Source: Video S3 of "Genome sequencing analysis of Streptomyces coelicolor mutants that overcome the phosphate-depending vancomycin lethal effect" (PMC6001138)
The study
The author selects mutants of the bacterium Streptomyces coelicolor that grow with vancomycin in phosphate-rich medium, where the parent strain does not, sequences them, and compares their resistance and growth.

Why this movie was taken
It is one of six matching movies, one per strain (two parental strains, W1 and W2, and four mutants). This one shows L1, a mutant isolated from W1, which is strain M145 carrying the vancomycin-inducible reporter plasmid pVJ-neo. Spores were loaded into a CellASIC ONIX B04A microfluidic plate and supplied with a constant flow of TSB liquid medium, without vancomycin. There is no fluorescent marker: it is a single grey-scale transmitted-light view (called phase contrast in the text, bright field in the caption), taken with a 100x oil objective. One image every 10 min for 20 h, played at 4 frames per second. No scale bar or clock is visible in the first and last frames.

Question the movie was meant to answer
How do spores of this strain grow over time in medium without the antibiotic, in pace and in form, for comparison with the other strains?

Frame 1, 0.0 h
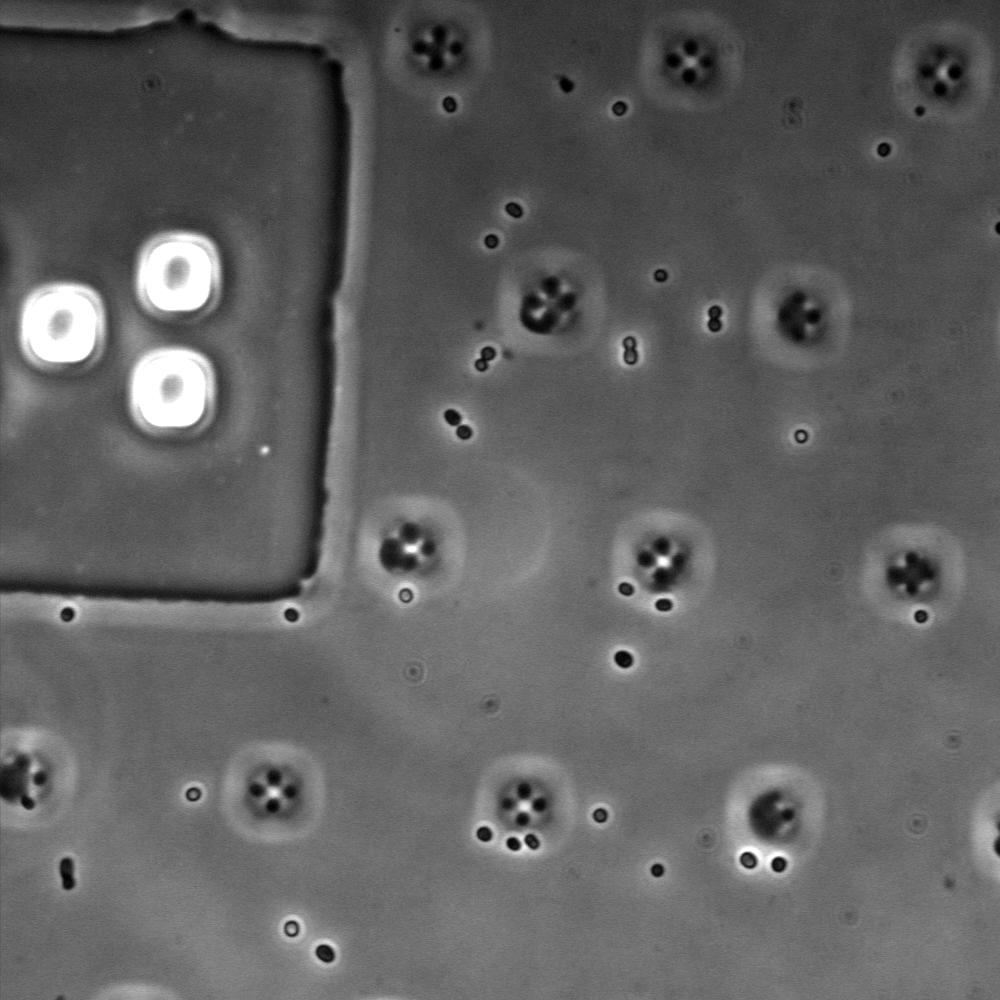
The system is a scattered population of *Streptomyces coelicolor* L1 spores, each able to found a branching mycelium. From other work, a dormant spore holds a condensed chromosome and trehalose reserves inside a thick wall. With water and nutrients it rehydrates and loses refractility, swells, and then sends out one or more germ tubes. The tubes lengthen at their tips, where DivIVA-organised complexes direct new peptidoglycan insertion, and later branch into hyphae divided by only occasional cross-walls.

Vancomycin blocks that wall synthesis by binding the D-Ala-D-Ala ends of its precursors. Here the drug is absent, so the movie asks whether a mutant selected to survive it germinates and extends normally, or pays a cost in pace or form.

At this point the spores have not visibly germinated: the few dozen compact, round to oval bodies bear no germ tubes. Most are single, but several sit in pairs, probably remnants of the spore chains in which they formed. Some have pale centres while others are uniformly dark and a few look larger, so the population may already be unevenly hydrated, though focus also alters this contrast. Several rest against the chamber's regularly spaced supports and wall, which are not cells, while medium flows past.

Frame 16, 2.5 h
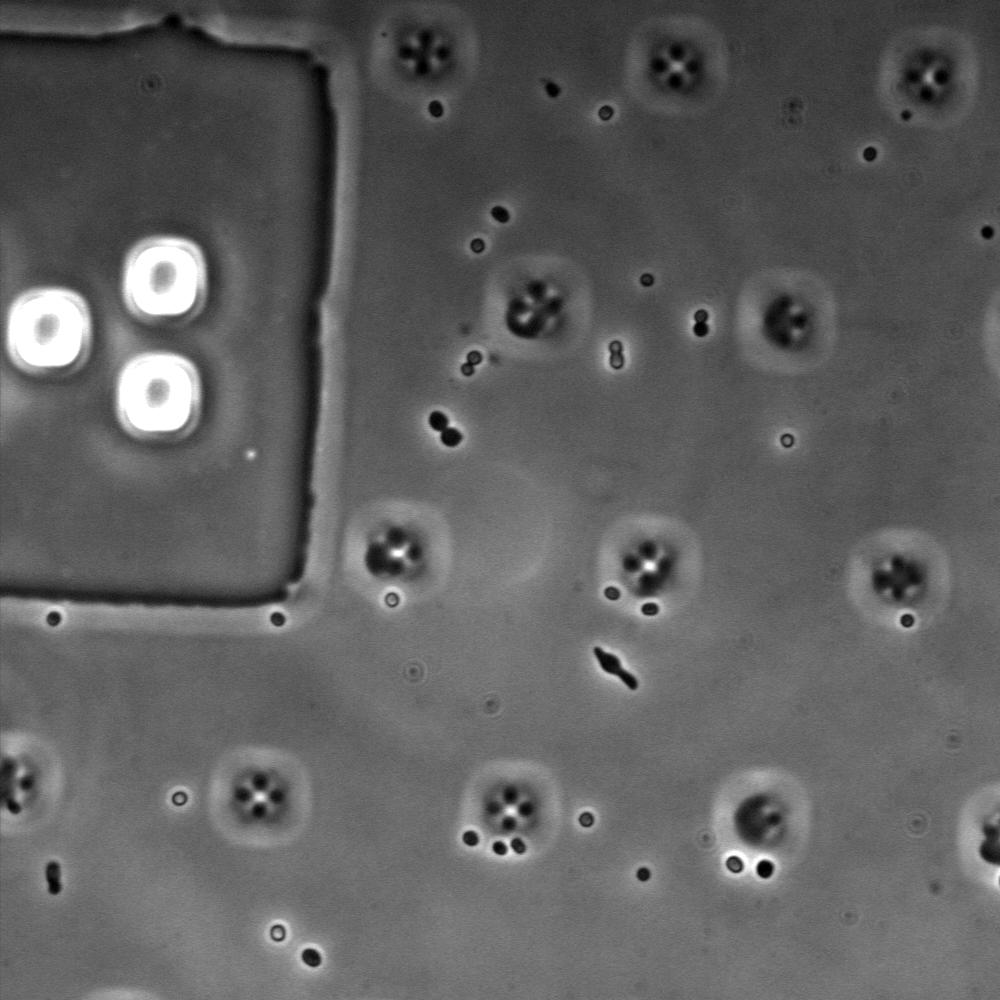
Germination has begun, but very unevenly. One spore, already among the largest and darkest at the start, has sent germ tubes out of opposite ends, and the two poles did not start together. One end becomes pointed from about 0.8 h, while the opposite end protrudes only at about 1.8 h. By 2.5 h the later tube is already the longer of the two, so emerging first did not make a tip dominant. Both tubes are unbranched and the swollen body still sits between them. Growth has switched from whole-cell expansion to two poles, probably each with a DivIVA-organised site of wall insertion.

Other spores are at earlier steps. Both members of one touching pair have swollen and darkened, and one spore in each of two other pairs has lost its paler centre while its neighbour has not. This darkening fits water entry and loss of refractility, and supports the earlier reading of uneven hydration. Neighbours share the same medium, so the lag probably reflects each spore's own state, such as its wall or reserves.

Most spores remain compact and little changed, including the pale-centred ones, which may be dormant or non-viable.

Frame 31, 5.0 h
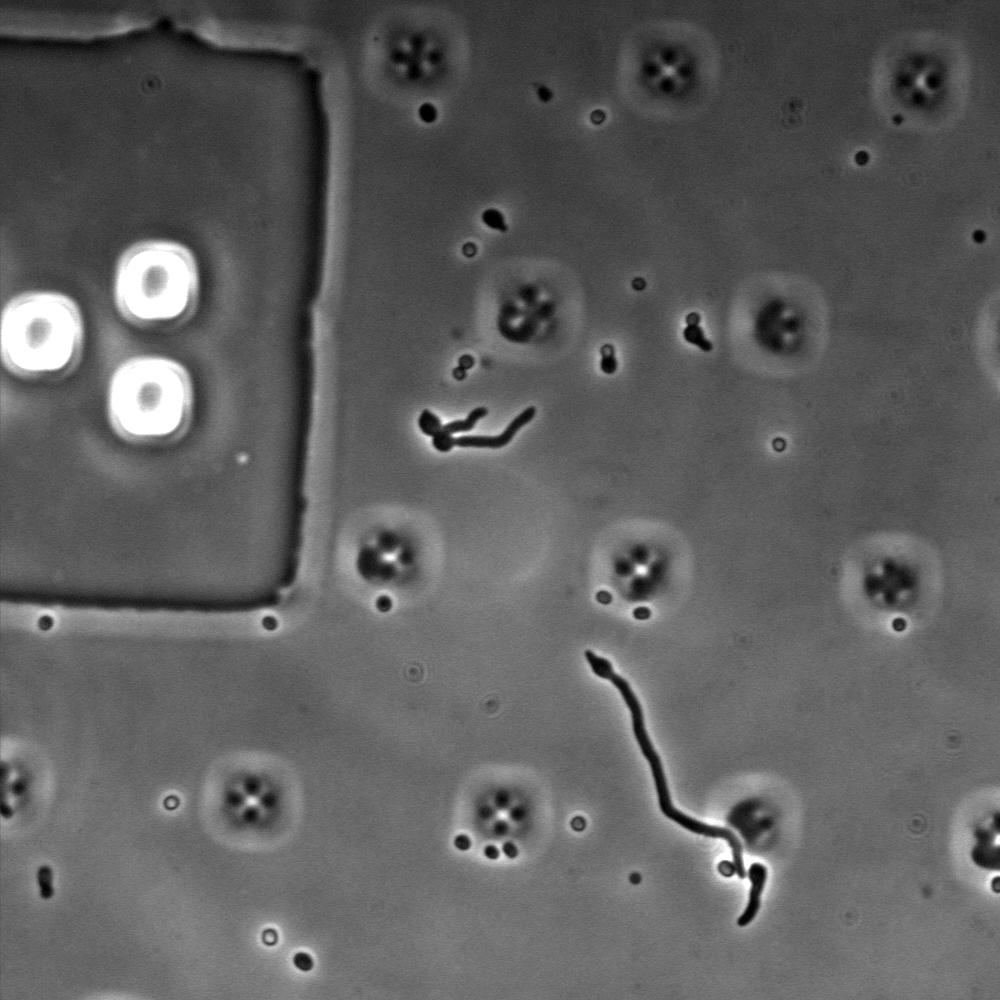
Germination is spreading through the population while the first germling settles into strongly one-sided tip growth. One of its tubes lengthens several-fold and speeds up over the interval; the opposite tube stays a short stub. Both poles share one cytoplasm, so the difference probably lies in the tips, perhaps how much DivIVA-organised wall machinery each holds. The acceleration fits a growing cell making more precursors for a single active tip. The hypha is still unbranched and turns sharply near a support, possibly deflected by it.

Other spores follow in turn. One member of the swollen pair sends out a tube by about 3.3 h, and a second tube from that pair is clear by 4.7 h. A spore beside a support germinates by 3.7 h, and the dark member of a mismatched pair by 4.7 h, its pale partner still inert.

A pale-centred spore darkens at around 4 h, as does one in another pair, so some spores I suggested might be non-viable were only slow to activate.

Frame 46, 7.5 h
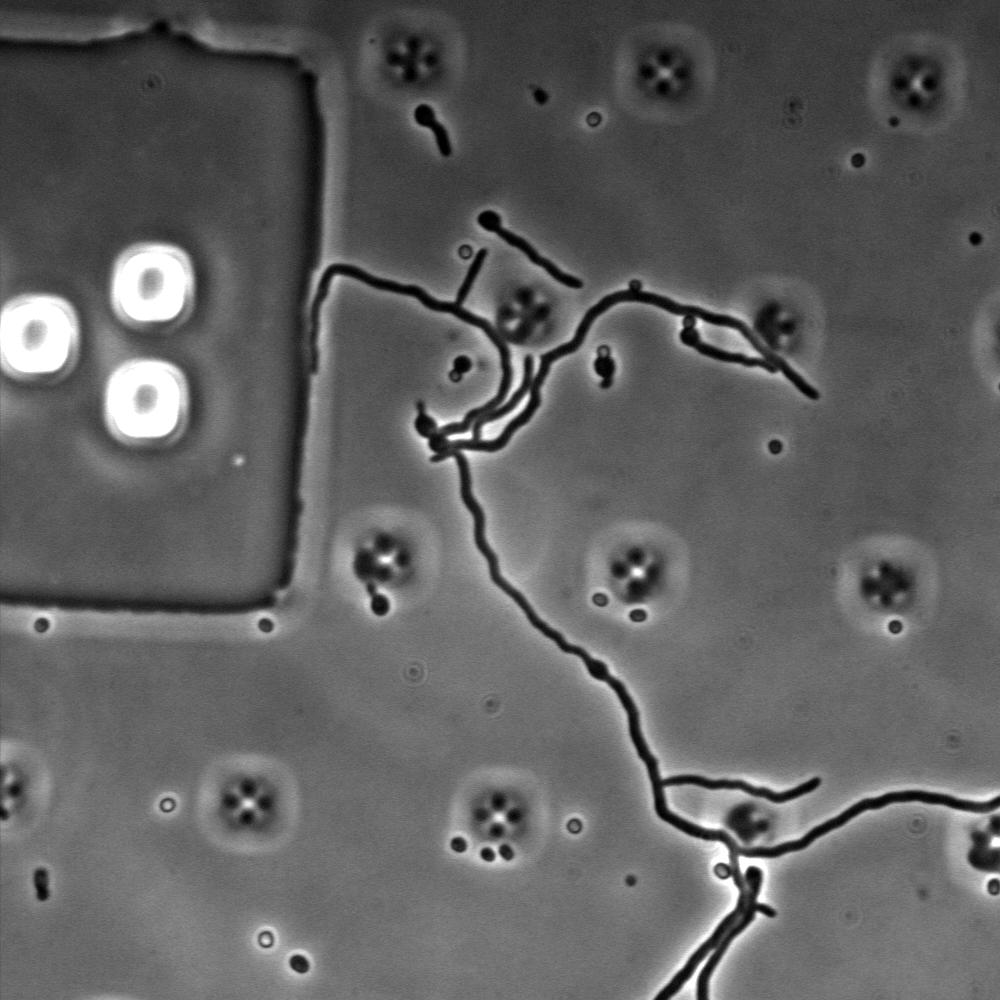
The oldest germlings are becoming branched mycelia, so growth now depends on the number of tips as well as on how fast each one extends. The first hypha's leading tip leaves the view by about 5.8 h. Side branches then arise behind it, one beside the support by 6.3 h and another nearer the spore by 6.7 h. In other work, fragments of DivIVA left behind a growing tip seed such branches, which is probably happening here.

The stubby opposite tube revives and accelerates, reaching the germinated pair by 7.5 h. It was delayed rather than permanently inactive, perhaps until it gathered enough wall machinery or precursors.

The pair's two tubes lengthen and branch, and new outgrowths emerge around its spore bodies by 7.5 h. One hypha meets the chamber wall at about 7.0 h and turns along it, extending despite the obstacle.

More spores germinate beside two supports, and another pale spore darkens, while many remain inert. The early lag is therefore widening into large differences in biomass.

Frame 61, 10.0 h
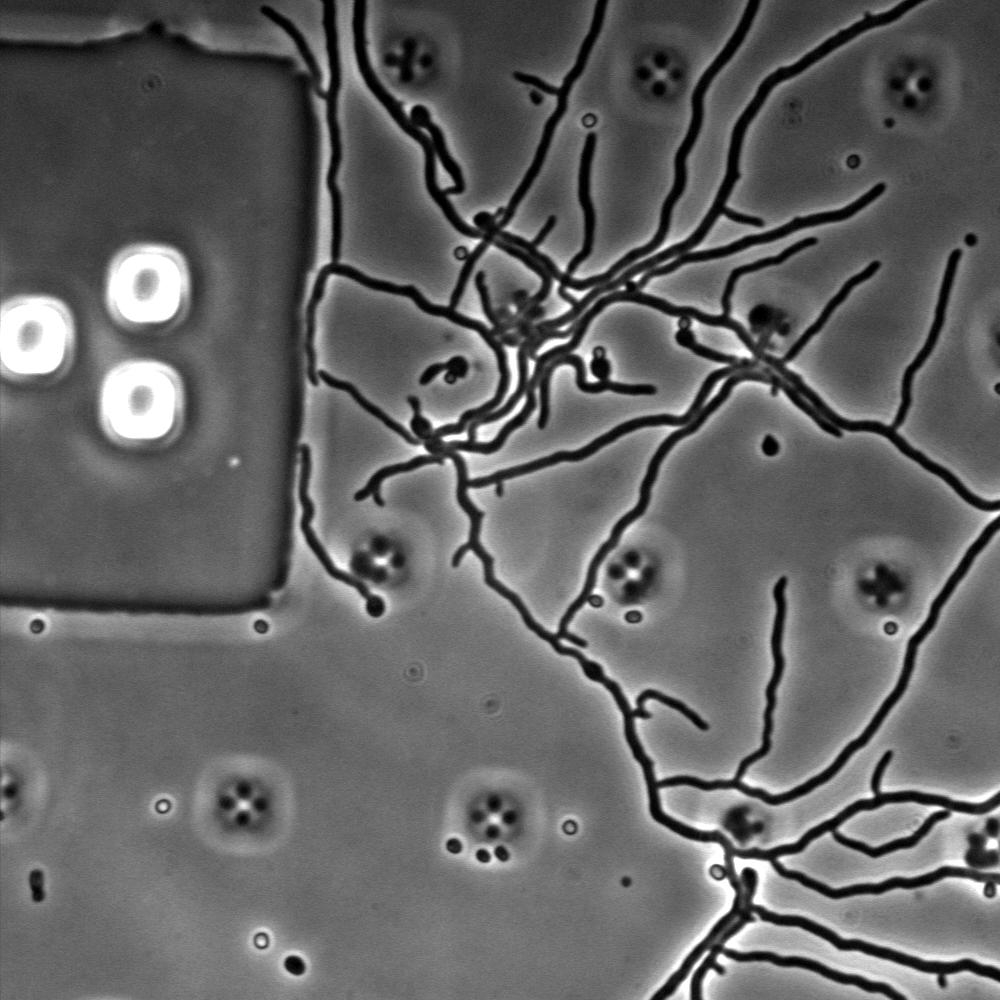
The mycelium is now multiplying its growing tips: side branches arise along older hyphae, lengthen quickly and branch again. The revived tube of the first germling, unbranched at 7.5 h, shows this clearly. A branch near its spore appears by 8.0 h and another near the germinated pair by 8.3 h; both reach the support across the gap by about 9.7 h. As each tip needs wall precursors, this suggests supply from the older hyphae is rising. Hyphae stay fairly even in width, without visible bulging or lysis.

The tip running along the chamber wall stops at about 7.8 h and gains almost nothing afterwards. By 8.0 h a branch emerges on the outer side of its bend and runs the opposite way, leaving view by 9.2 h. In other work, branches prefer the outer side of curved hyphae and curvature is thought to favour DivIVA assembly (PMC3297577), which could explain the site.

Late spores still join: one beside a support sends a tube to the wall, and an isolated spore becomes pointed by 10.0 h. Others remain inert, leaving one region uncolonised.

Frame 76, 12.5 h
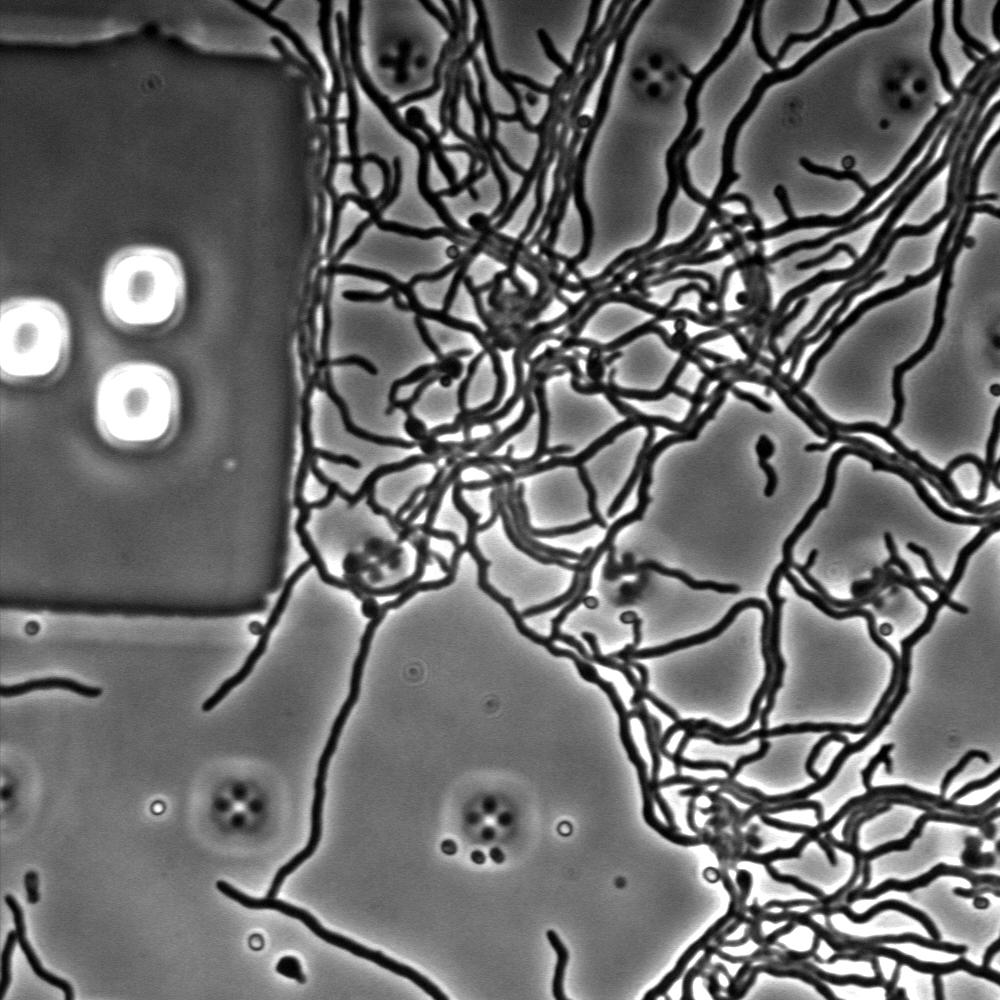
The mycelium is shifting from reaching outward to filling in, as older hyphae branch along their length and turn open spaces into mesh. One hypha meets a neighbouring trunk at about 11.3 h, turns, and then runs along it as a close pair. The trunk itself, rather than the new arrival, buds a side branch at about the same time, which reaches a support by 11.8 to 12.0 h. A second hypha crosses the same trunk, meets the next one and also turns to follow it. Such pairing builds the bundles, probably because contact guides tips in this shallow chamber. Crossings are common, but these images cannot show whether any hyphae fuse.

The uncolonised region is now being invaded. A hypha leaves the late-germinated spore beside the support, or a branch arriving there, by 11.3 h and extends steadily until it meets a hypha from outside the view by 12.5 h.

The isolated spore, pointed at 10.0 h, has made only a short, wavy tube, far slower than established hyphae, which probably draw precursors from a longer cytoplasm. Another lone dark spore in the invaded region puts out a stub only by 12.5 h. Pale spores remain inert in the same medium, so nutrient supply alone does not explain their dormancy.

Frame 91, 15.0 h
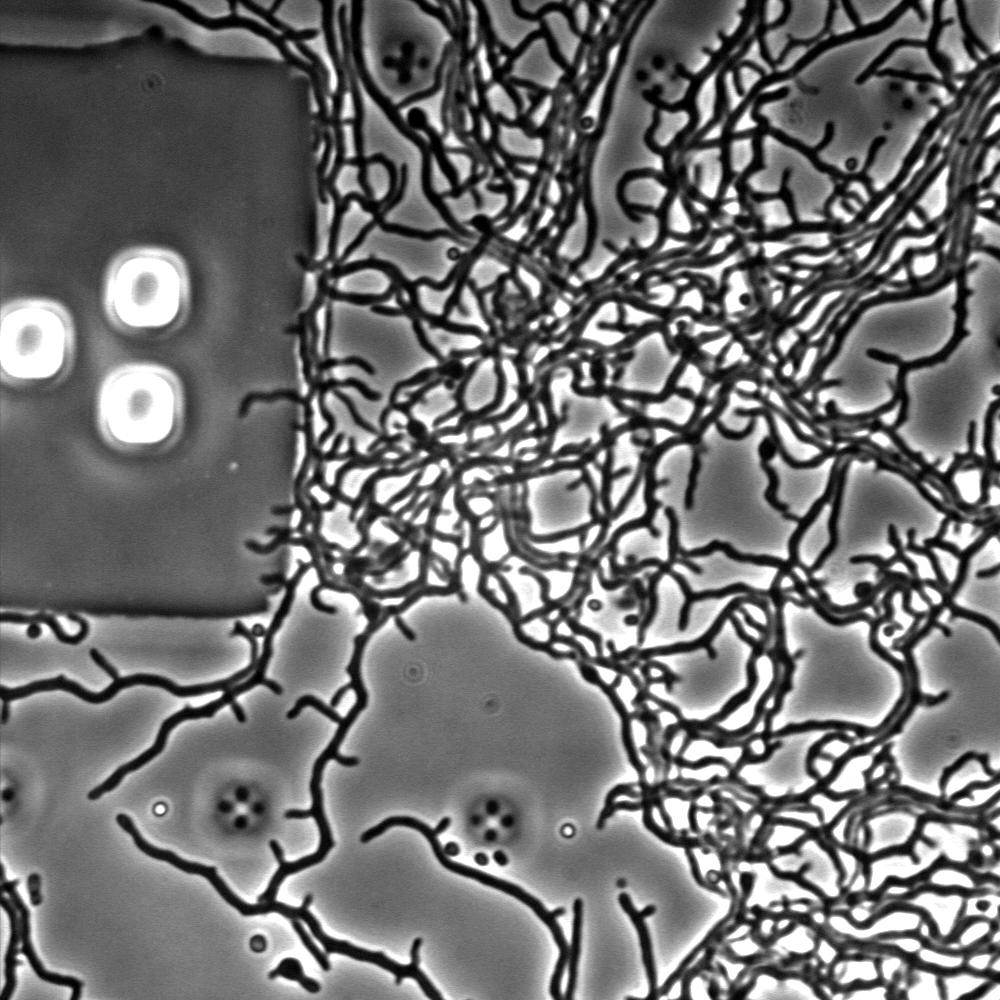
The whole mycelium stops extending almost at once, then restarts by budding. Growth is brisk at about 13.0 h, falls steeply within about 20 min in most regions, sparse and crowded alike, and by 14.2 to 14.5 h almost no new length appears anywhere. The hypha leaving the wall's corner only creeps after 13.3 h, and one newly entering the open area passes the lower support and is nearly still from 13.8 h. From about 14.7 h growth returns across the field, mostly as a crop of short buds along older trunks, even on sparse hyphae.

Collisions or crowding cannot silence distant, uncrowded tips together, so a shared cause is more likely: an interruption in flow or temperature, or a mycelium-wide switch in nutrient use. None was measured. Restarting from buds suggests that some old tips lost their polarity sites. In other work, overexpressing the kinase AfsK dismantles the tip's DivIVA complex and seeds several daughter complexes that become branches (PMC13432765). That would fit, but is untested here.

One branch enters the chamber wall's edge at 13.3 h, probably through a thin gap, and others follow by 15.0 h. A trunk branch touches the isolated spore by 13.0 h, while its own tube lengthens only slightly. Pale spores stay inert.

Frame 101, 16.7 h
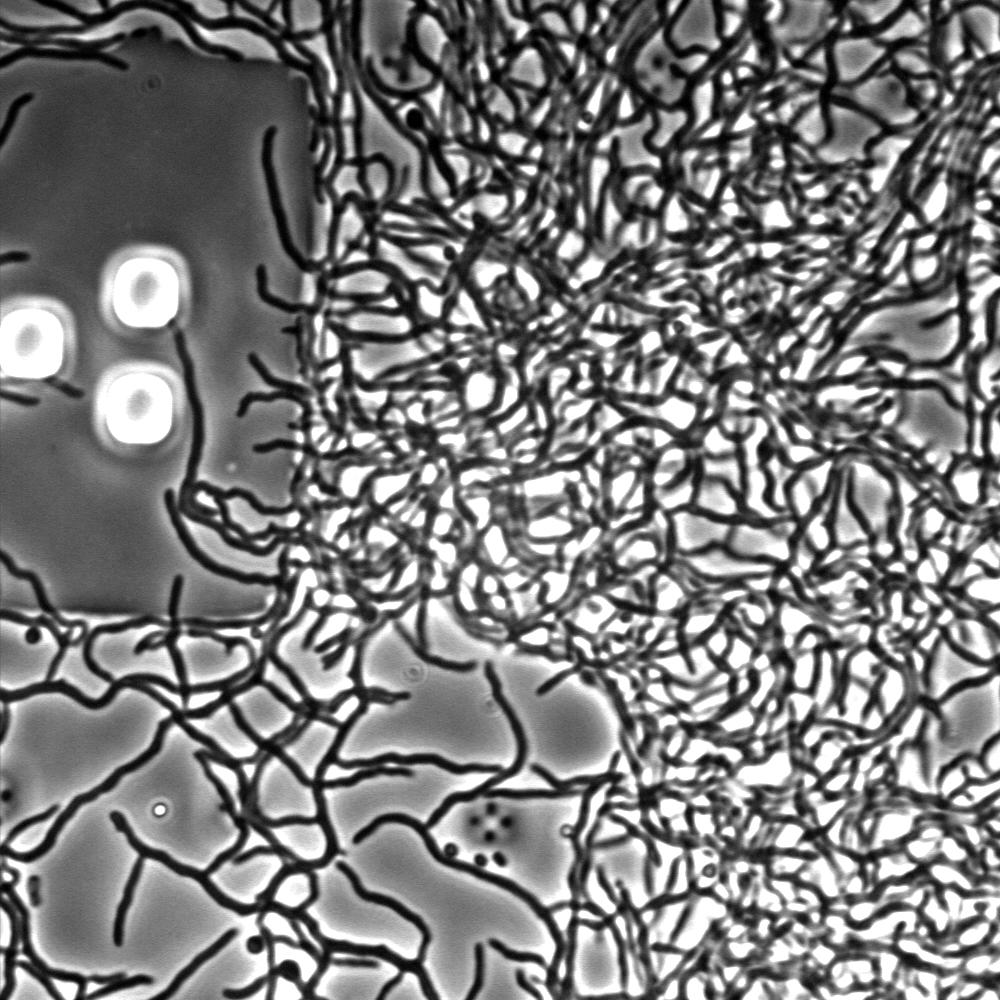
The mycelium turns its crop of buds into full-length branches, so many new tips now replace the few stalled ones. By about 15.3 h new length accumulates in most regions as fast as before the halt, and later somewhat faster, so the older hyphae kept their capacity to feed growth. On the sparse hypha beside the lower support, the leading tip has hardly moved since 15.0 h. A small bud behind it, however, grows into a long branch by 15.8 h and nearly reaches a hypha across the gap by 16.7 h. A branch across the opening likewise outgrows its stalled parent tip.

Recovery this quick and field-wide fits a shared limit being lifted, such as restored supply or a completed metabolic switch, but does not say which. Old tips that stay still beside fast new branches need a second, local explanation. They probably lost their wall-building machinery, with new polarity sites formed behind them, as AfsK could do. This loss is not universal: the tip from the wall's corner resumes.

In the dense region, side branches fill the remaining gaps, and overlapping, blurred hyphae suggest layering. Several branches push further into the wall's gap, one reaching its posts, while the first to enter stays stalled. Pale spores remain inert.

